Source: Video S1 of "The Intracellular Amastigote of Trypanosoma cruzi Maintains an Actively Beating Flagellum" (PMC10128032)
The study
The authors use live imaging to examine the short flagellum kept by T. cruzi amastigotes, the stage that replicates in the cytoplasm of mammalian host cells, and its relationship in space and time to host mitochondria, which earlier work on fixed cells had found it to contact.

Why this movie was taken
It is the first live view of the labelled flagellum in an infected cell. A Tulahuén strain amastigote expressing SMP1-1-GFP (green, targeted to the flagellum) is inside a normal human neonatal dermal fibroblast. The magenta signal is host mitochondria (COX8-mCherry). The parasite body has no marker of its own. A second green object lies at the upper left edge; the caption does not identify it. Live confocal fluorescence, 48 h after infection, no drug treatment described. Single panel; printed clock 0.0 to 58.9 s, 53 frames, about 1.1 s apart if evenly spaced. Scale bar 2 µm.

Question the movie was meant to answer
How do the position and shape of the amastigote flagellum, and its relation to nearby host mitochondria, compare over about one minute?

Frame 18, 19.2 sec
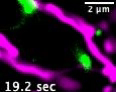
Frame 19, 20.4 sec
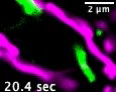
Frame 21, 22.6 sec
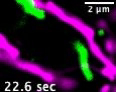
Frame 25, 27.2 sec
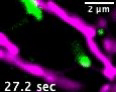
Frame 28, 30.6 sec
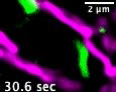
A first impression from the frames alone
Beating seems intermittent, with multi-second holds in an extended pose. Frames: three successive near-matching extended poses occur twice, the second with only about 0.1 µm of tip drift, between runs in which pose changes almost every sample. The distal shaft then dims steadily from frame 50. Inference: an arrest and restart mechanism, such as calcium, cAMP or energy supply, could gate the beat. A fast beat sampled at matching phases could mimic pauses at 1.1 s spacing.

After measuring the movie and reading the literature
Parasite's tiny tail sometimes seems to pause
Inside a human cell, the short tail of the Chagas parasite looks almost still for about two seconds once in a one-minute movie, and the same paper already plots irregular beating of this tail with gaps lasting seconds.

First, what could not be tested: Movie S1 does not show what the flagellum did between samples, and nothing in these files tests a cause of rests.

The amastigote of Trypanosoma cruzi keeps a flagellum only a few micrometres long. Here it is sampled every 1.1 s. The first reader saw two rests and a final dimming; one of these three events looks like a rest. At frames 34-36 the tip moves 0.14 then 0.02 µm, and frames 35 and 36 match at noise level without being duplicates. Frames 19-21 also show small tip steps, but the shaft moves one way through frame 23: a slow sweep. At frames 50-53 the distal end fades first while the proximal shaft stays bright, best read as tilt out of the optical plane; a small spot also dims from frame 49, so a partial focus shift is not excluded. Shuffling frames shows poses persist (p=0.001), but the strict hold itself has p=0.054 and depends on threshold.

Can matching slow samples be trusted? Thinned to about 1.1 s with the tolerance of frames 34-36, the CL Brener cell gave 25 matching triples, 5 still throughout, and the mouse-cell movie 16, none still. A large excursion was hidden in 4 of 25 and 9 of 16. Against aliasing, the continuously beating Y-strain flagellum gave no matching triple in 283 windows. So the event at 34-36 is about even odds.

In-plane holds of at least 1.5 s were found in 2 of 4 faster movies, one flagellum each: CL Brener, up to 2.87 s, and mouse-cell, 2.52 s. Under a stricter threshold the mouse-cell hold shrinks to 1.08 s; under a looser one Brazil also qualifies; Y never exceeds 0.61 s. The resting shafts viewed are foreshortened, so movement along the viewing axis could be missed.

The source paper already contains this. It calls the beat quasiperiodic, 0.69 Hz on average and highly variable. Its tip trace has plateaus of about a second, and Fig. S2 shows many gaps of several seconds, some near ten, recorded at 30 ms. Small movements were thresholded out, so those gaps are not proven stillness. It does not score pauses.

Seen: irregular beating with gaps in some cells. Untested: the mechanism. Blocking respiration reversibly impairs beating, which shows a need for energy, not that energy times the rests; calcium and cAMP were not examined. Random timing alone could give such gaps (inference). The finding is ordinary and already plotted, partly mimicked here by slow sampling.

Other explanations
(1) Sampling alias, about 50% for frames 34-36. For: thinning the faster movies to about 1.1 s with 34-36-like tolerance, the triples that matched were still throughout in 5 of 25 (CL Brener) and 0 of 16 (S6); strict pairs were still in 5 of 24 and 0 of 17. Against or weaker: not still does not mean a full beat, since a large excursion was found in only 4 of 25 and 9 of 16 triples (3 of 24 and 12 of 17 pairs); the continuously beating Y flagellum gave 0 false triples of 283 windows; looser 19-21-like triples were still in 33 of 64 (CL Brener), 13 of 40 (S6) and 0 of 2 (Brazil). (2) Tilt out of plane at frames 50-53, about 85%: distal-first loss with bright proximal shaft, and the authors note 3D rotation. Against: the separate small spot also dims, 157 at frame 48 to 31 at 49, then 36, 60, 98, 88, so a partial focus shift is not excluded; but the flagellum was bright to its tip at 49-50 when the spot was dimmest. (3) Bleaching, duplicated frames or whole-field freeze, below 5%: distal shaft bright at frames 45, 46, 49, 50; second flagellum steps 0.34, 0.16, 0.60 around the hold, step-size correlation 0.08. Against: its 35-36 step is also small (0.16, median 0.37), so independence is weakly tested. (4) Gating by calcium or cAMP: untested; below 10% as something these data can show. Energy: inhibiting respiration reversibly stops beating, but nothing links energy to second-scale rests. (5) Mitochondrial contact holding the tip: by eye the distal end is free of the bright mitochondrion at 34-36; not quantified.

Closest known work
PMC10128032 (opened, source): same stage, faster sampling, plots irregular beats and multi-second gaps; it does not name or score pauses or the pose held. PMC10470501 (opened, passages; commentary): repeats quasiperiodic, variable-frequency, rotational beating and mentions FCaBP as a possible sensor; no pause analysis in the passages read. PMC5110981 (abstract opening only): cAMP induces wave reversal in Leishmania axonemes; different genus, reversal not arrest. PMC7595685 (abstract opening only): Leishmania beat types; not intracellular rests. Left as new: nothing established; only the untested question of a preferred resting pose.

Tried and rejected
19-21 as a hold (one-way sweep through frame 23). 50-53 as bleaching or a pause (distal-first loss). Spot brightness in a check as a focus check (the window cut off the spot; redone). A common freeze of both flagella (not supported but weakly tested). Thresholds are arbitrary and hold counts change with them, so both sets are given. Kept S6 frames are every fourth, 0.12 s apart, so faster movement would be missed. Foreshortened poses can hide movement along the viewing axis; all holds are in-plane only. The bright-field movie S2 was not measured.

